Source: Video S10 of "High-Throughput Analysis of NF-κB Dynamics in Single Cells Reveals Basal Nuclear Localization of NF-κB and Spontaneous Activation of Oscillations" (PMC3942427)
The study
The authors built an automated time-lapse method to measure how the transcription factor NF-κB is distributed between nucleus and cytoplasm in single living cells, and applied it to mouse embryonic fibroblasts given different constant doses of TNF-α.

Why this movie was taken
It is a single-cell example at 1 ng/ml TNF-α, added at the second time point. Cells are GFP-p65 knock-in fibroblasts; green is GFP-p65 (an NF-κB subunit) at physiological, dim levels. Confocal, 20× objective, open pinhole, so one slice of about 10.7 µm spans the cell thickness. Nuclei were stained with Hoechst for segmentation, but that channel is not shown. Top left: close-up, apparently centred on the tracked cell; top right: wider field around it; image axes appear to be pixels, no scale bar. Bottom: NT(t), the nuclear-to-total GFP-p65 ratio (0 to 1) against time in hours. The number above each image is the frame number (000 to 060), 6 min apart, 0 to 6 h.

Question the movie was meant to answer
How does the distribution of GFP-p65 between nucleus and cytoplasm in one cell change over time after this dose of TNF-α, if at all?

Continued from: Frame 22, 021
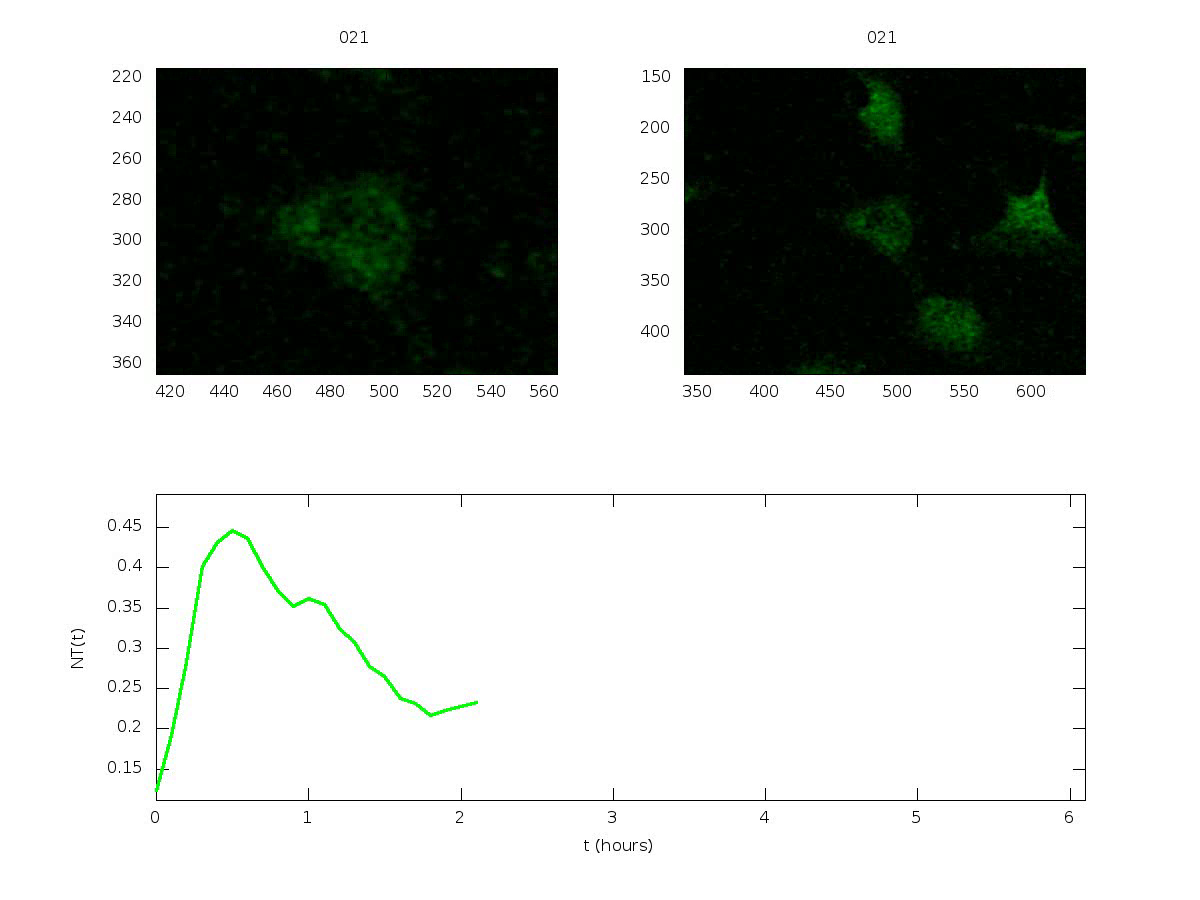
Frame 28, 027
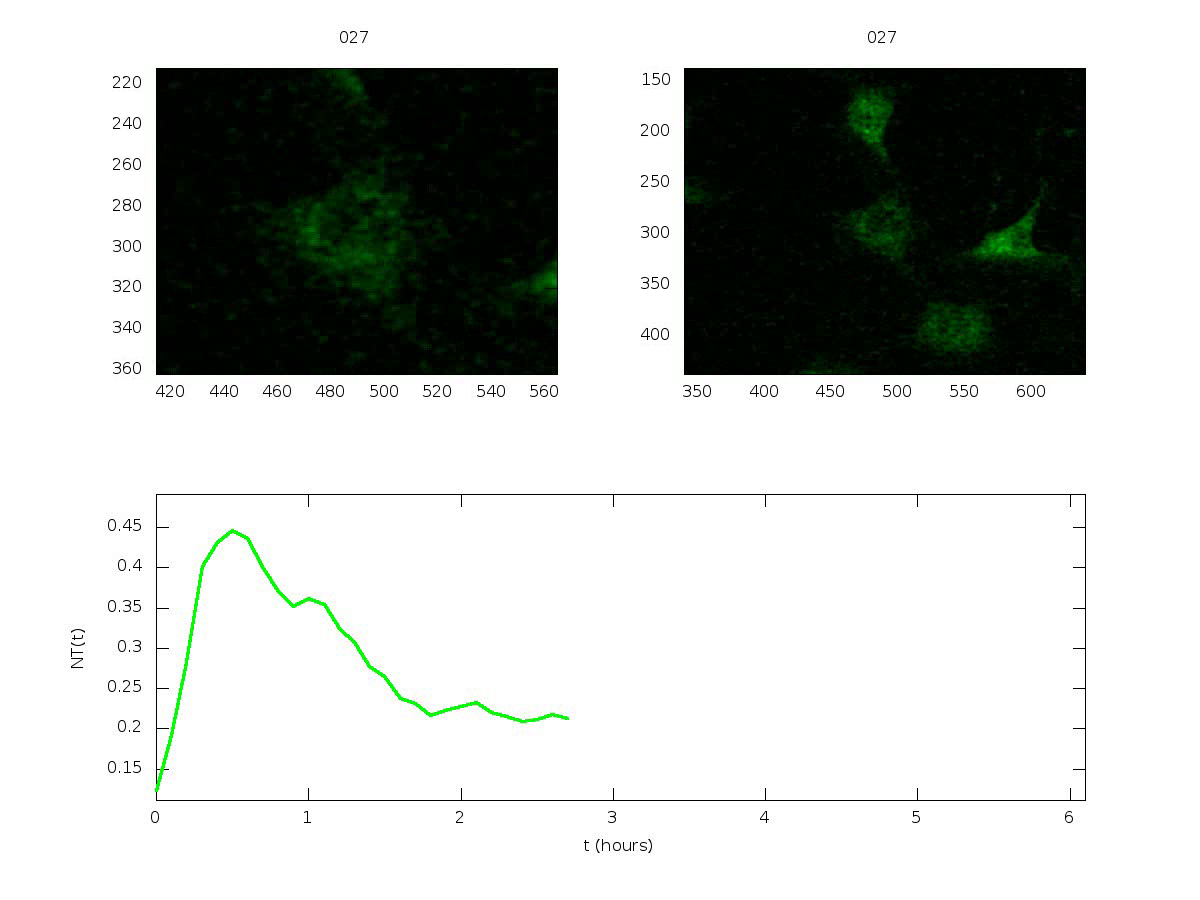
The tracked fibroblast has settled into a low plateau, with p65 import and export close to balance. NT eased from about 0.23 to 0.21, then varied by less than 0.01, so the small rise noted before was not the start of a second entry. NT has stayed between about 0.21 and 0.23 for nearly an hour, and some 28% of the original rise remains 156 minutes after TNF-α. GFP-p65 agrees: a dim oval nucleus shows within a brighter cytoplasmic rim, less sharply than at rest.

Probably, persistent TNF-α keeps weak IKK activity going while NF-κB-driven IκBα synthesis replaces what is destroyed. Cytoplasmic p65 overlapping the nucleus, or a change in cell shape, could also hold NT above its starting value. In GFP-p65 fibroblasts pulses most often crest about 90 minutes apart (PMC4798970), and another cell at this same dose (Video S9) crested a second time at 2.0 h. This cell has passed that time without one, like the minority that make one pulse followed by small irregular fluctuations (PMC2747007).

The lower neighbour briefly shows a darker centre, too fleeting to call exit, while the right-hand cell keeps shifting its body and reshaping.

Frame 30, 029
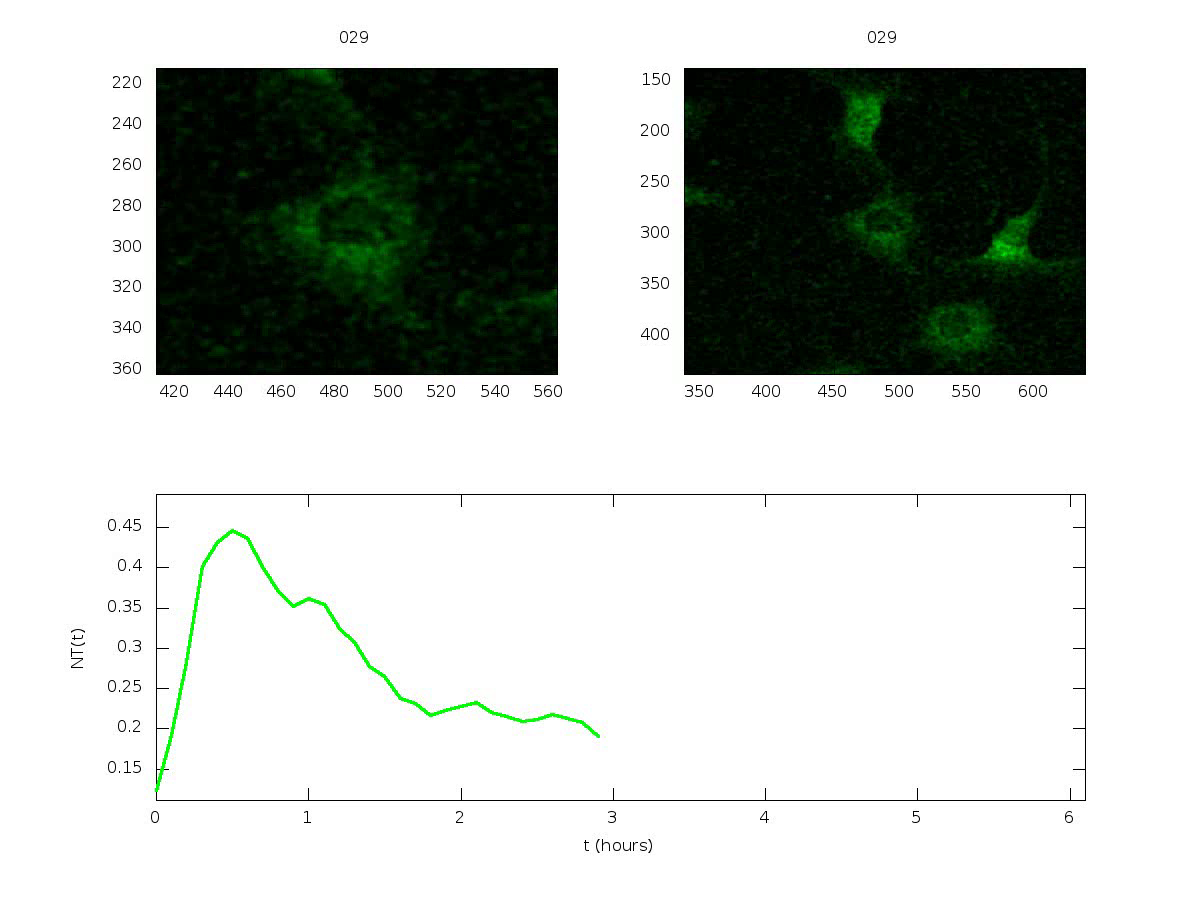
The tracked fibroblast is again losing NF-κB from its nucleus, so the low plateau was not its final balance. NT eased from about 0.212 to 0.207, then fell to about 0.19, a larger step than any within the plateau; about a fifth of the original rise remains 168 minutes after TNF-α. GFP-p65 now forms a clear cytoplasmic ring around a dark nucleus that keeps a faint signal near its centre.

IκBα is probably gaining on the remaining IKK activity and capturing more p65, perhaps helped by A20. Sharper focus could also strengthen the ring and lower NT by reducing cytoplasmic overlap, so one larger step does not yet establish a new decline.

The lower neighbour also shows a darker centre in two successive images, making the exit that earlier seemed too fleeting more credible, though better focus would sharpen both cells together. The upper and right-hand cells show no clear dark nucleus.

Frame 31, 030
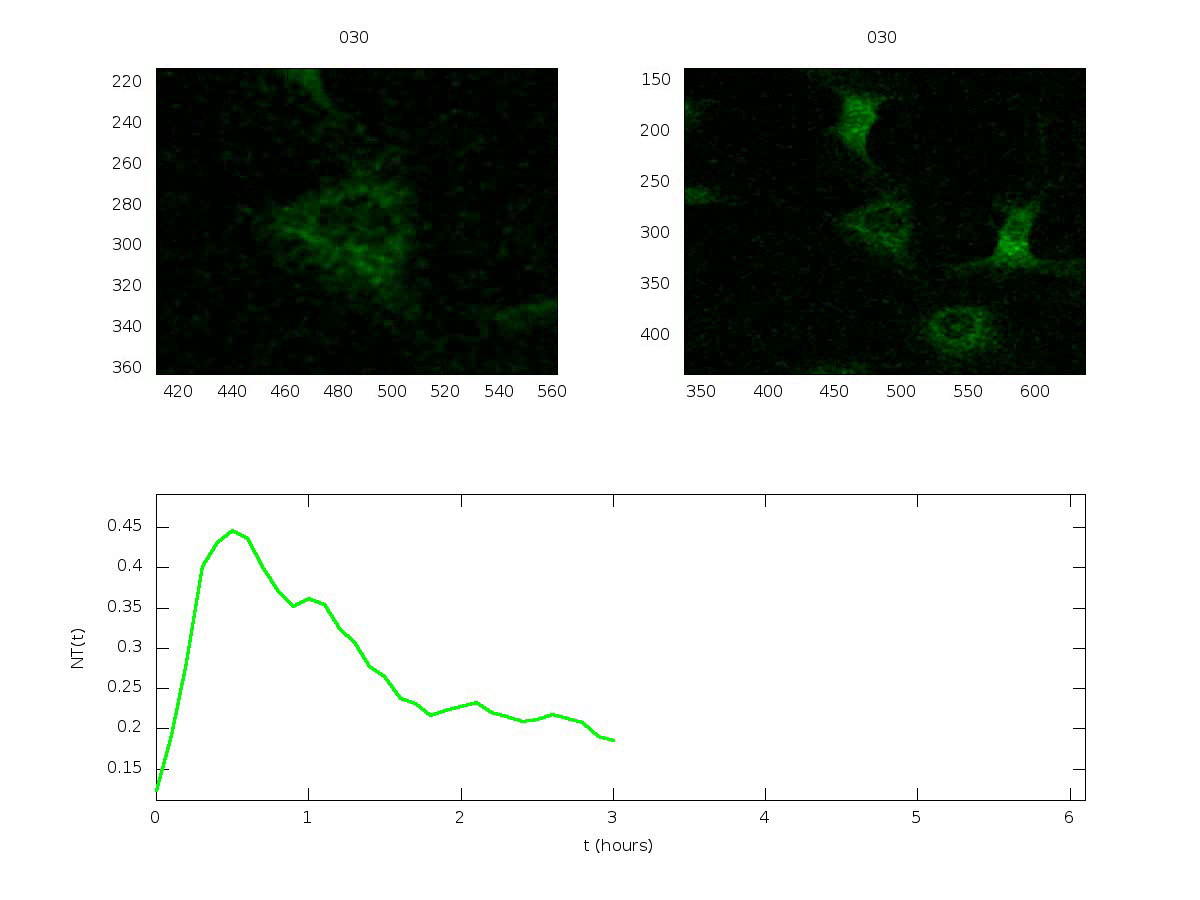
The tracked fibroblast has kept the lower nuclear NF-κB level it reached six minutes ago, but removal has slowed again. NT slips only from about 0.19 to 0.185, leaving roughly a fifth of the original rise 174 minutes after TNF-α. A step this small is within the curve's usual scatter; what matters is that the preceding drop did not rebound. The cell body has become more triangular and the GFP-p65 ring less crisp, yet NT stays low, which weakens sharper focus as the reason for that drop.

IκBα resynthesis probably now holds most p65 in the cytoplasm, while weak IKK activity under continuing TNF-α still frees a little. Cytoplasm overlapping the nucleus could also account for some of the gap above the resting 0.12.

The lower neighbour keeps its dark centre even as the tracked cell's outline softens, so p65 exit there is more convincing than a shared focus change. The upper and right-hand cells still show no clear dark nucleus.

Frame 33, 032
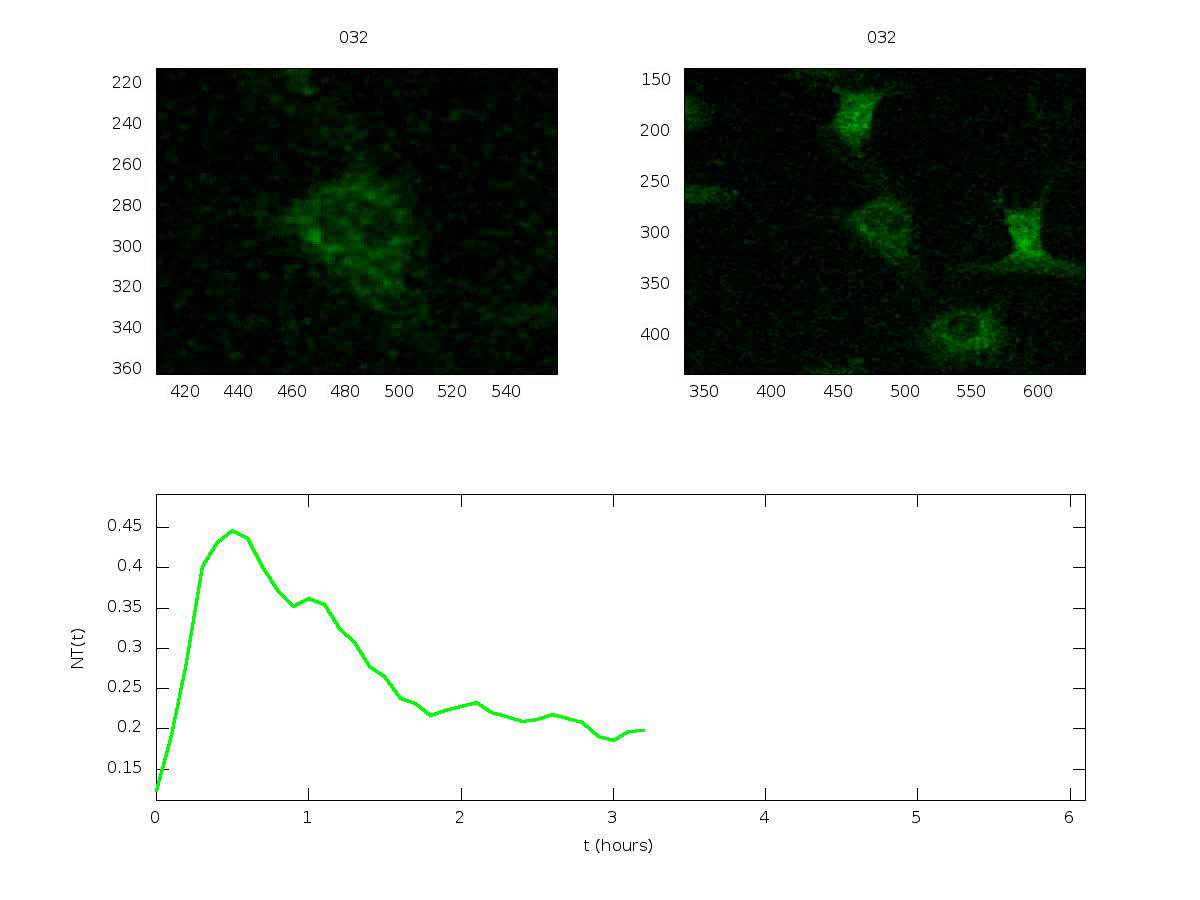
The tracked fibroblast has stopped losing nuclear NF-κB, and import and export are close to balance again. NT rose from about 0.185 to 0.196, then barely moved to 0.198, leaving roughly a quarter of the original rise 186 minutes after TNF-α. This regains over half of the recent dip, so the earlier suggestion of a lasting step to a lower level now looks weaker. GFP-p65 still surrounds a dim nucleus with faint signal inside, showing no obvious second entry. The gain of about 0.013 matches earlier wobbles that came to nothing, and the cell has drawn in its pointed side, which could add cytoplasmic overlap.

Probably, residual IKK activity keeps freeing a little p65 while renewed IκBα recaptures it, a slow turnover that holds the nuclear share nearly constant.

The lower neighbour keeps its dark nucleus, further supporting its p65 exit. The upper and right-hand cells remain bright and compact, with no readable nuclear boundary.

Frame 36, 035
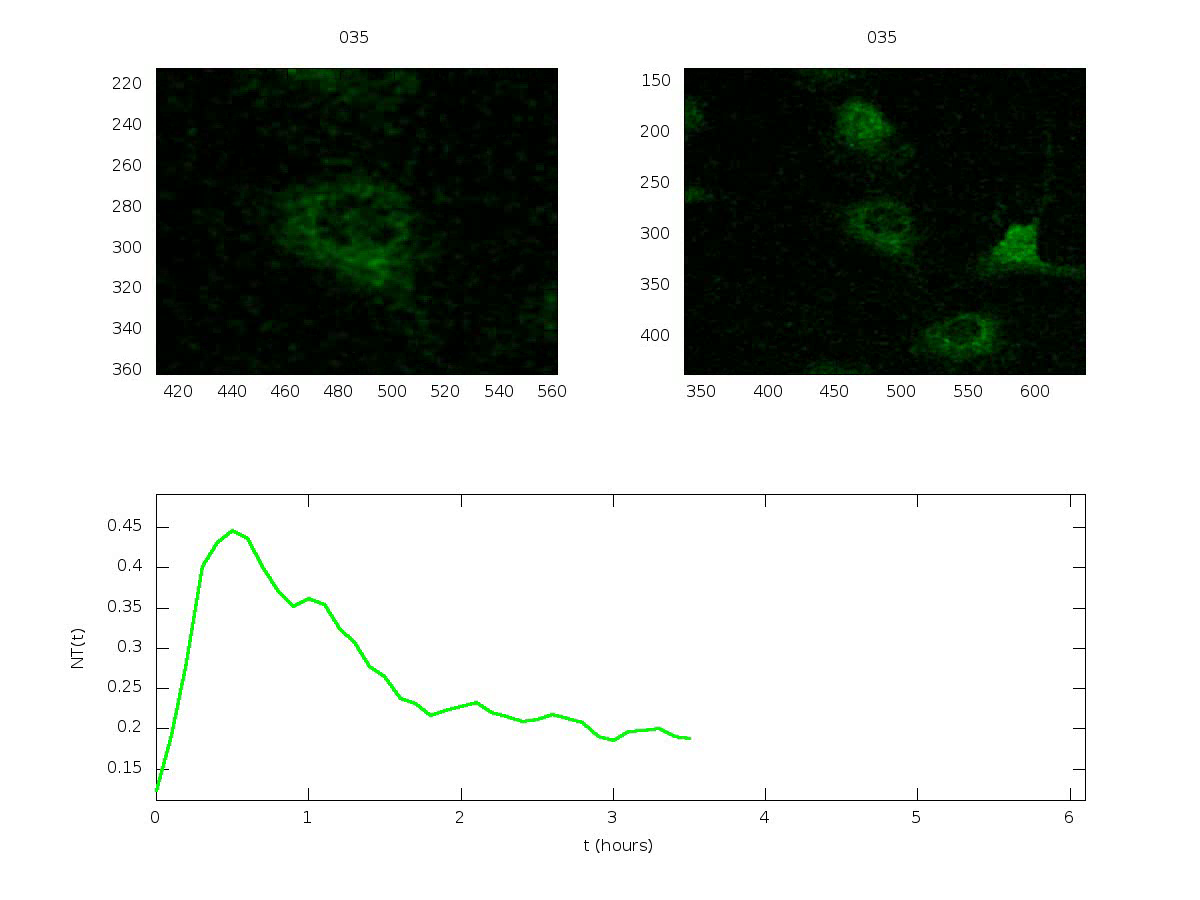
The tracked fibroblast still keeps most NF-κB out of its nucleus, and the recent upturn has faded without a second entry. NT edged up to about 0.20, then returned to about 0.187, leaving roughly a fifth of the original rise 204 minutes after TNF-α. GFP-p65 again forms a distinct cytoplasmic ring around a dark nucleus with faint signal inside.

I dismissed the lower level too readily: for over half an hour NT has stayed at about 0.185–0.20, below the earlier 0.21–0.23 plateau, so a slow, small downward drift is likelier, though changing cell shape could contribute.

Renewed IκBα, perhaps with A20 restraining IKK, is probably capturing slightly more p65 while continuing TNF-α still frees some. This fits a strongly damped response rather than repeated pulses so far.

The lower neighbour also keeps its dark nucleus. The upper cell has rounded and the right-hand cell has shifted its compact body, but neither shows a readable nucleus.

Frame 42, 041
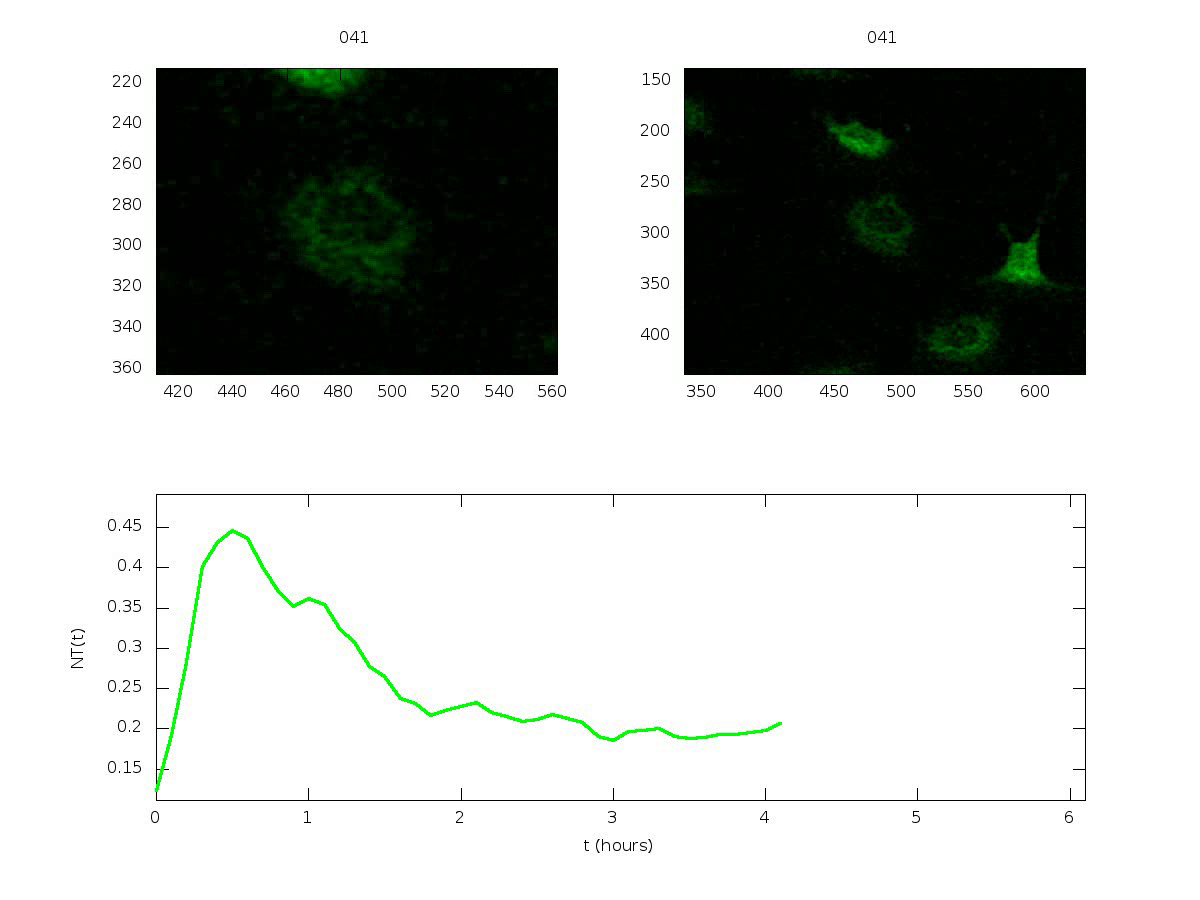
The tracked fibroblast still keeps most NF-κB outside its nucleus, but the nuclear share is creeping upward within its low range. NT rose from about 0.187 to 0.198 over half an hour, then to about 0.207 in the last, largest step, so roughly a quarter of the original rise remains 240 minutes after TNF-α. This just falls short of the 0.21–0.23 plateau that followed the first pulse. GFP-p65 still rings a dark nucleus with faint signal inside, so any re-entry is slight.

Weak IKK activity under continuing TNF-α may be freeing p65 a little faster than IκBα recaptures it. Even the last step is within earlier scatter, though, and the cell has grown rounder, so cytoplasmic overlap could raise NT without import. An unstimulated cell in the same study (Video S6) drifts by more than this before it activates, so a gain this small need not be a response to TNF-α.

The lower neighbour keeps its dark nucleus, so no shared second entry appears. The upper and right-hand cells have contracted into compact bodies, which still hide their nuclei.

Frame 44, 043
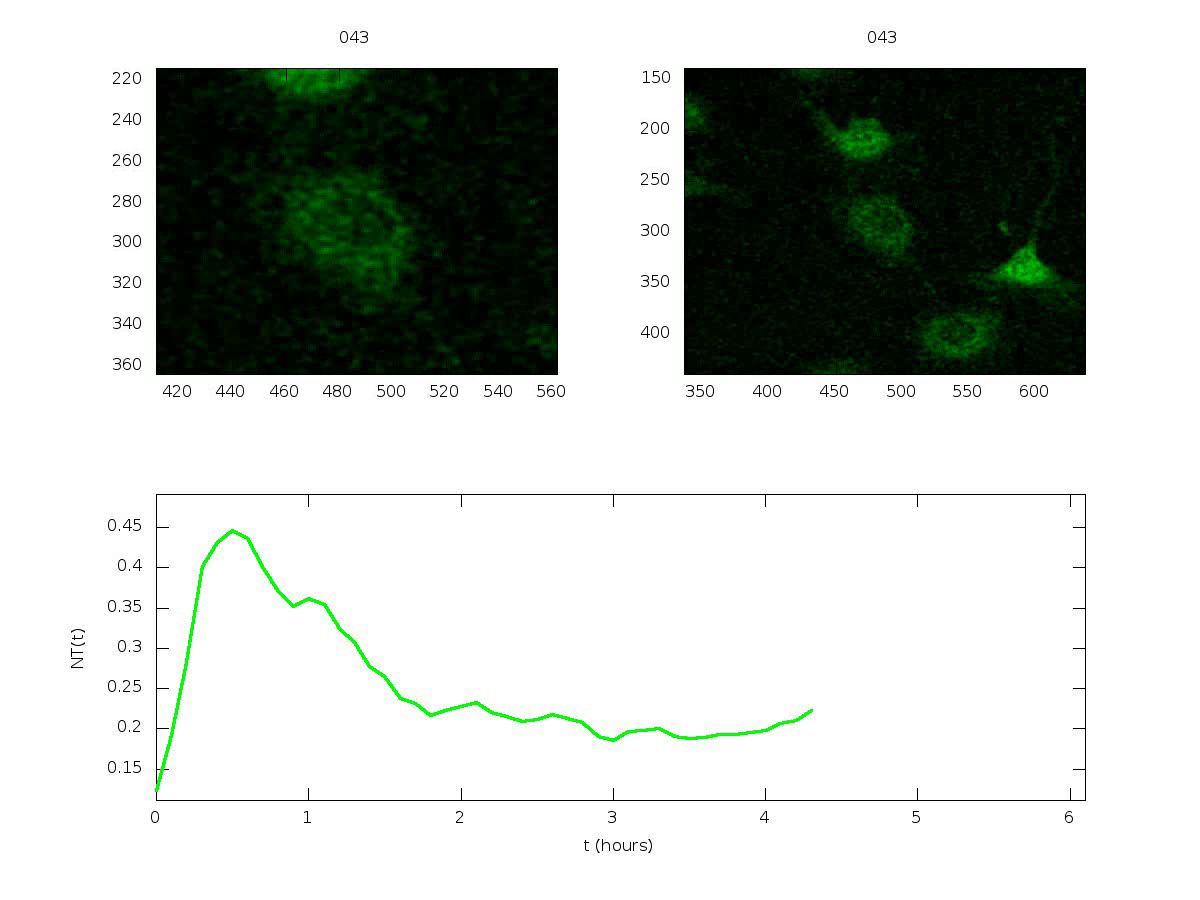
The tracked fibroblast may be letting slightly more NF-κB into its nucleus, and the slow climb now exceeds this cell's earlier wobbles. NT moved from about 0.207 to 0.21, then to 0.222, so it has gained roughly 0.035 since its 3.5 h low without a clear reversal. About 30% of the original rise is present 252 minutes after TNF-α, back within the old 0.21–0.23 plateau. GFP-p65 still ringed a crisp dark nucleus six minutes ago, but that ring has now blurred and filled in.

IKK under continuing TNF-α could be outpacing IκBα replacement slightly, perhaps as IκBα made during the first pulse runs down. This would be a weak, late second entry, far slower than the first. The largest step, however, coincides with a noisier, softer image that would mix cytoplasmic signal into the nucleus. An unstimulated fibroblast in the same study (Video S6) also makes swings of 0.03 or more in NT, so a gain of this size does not by itself show a renewed response.

The lower neighbour keeps a darker centre, so it shows no matching entry. The upper cell has broadened and the right-hand one flattened, with nuclei still unreadable.

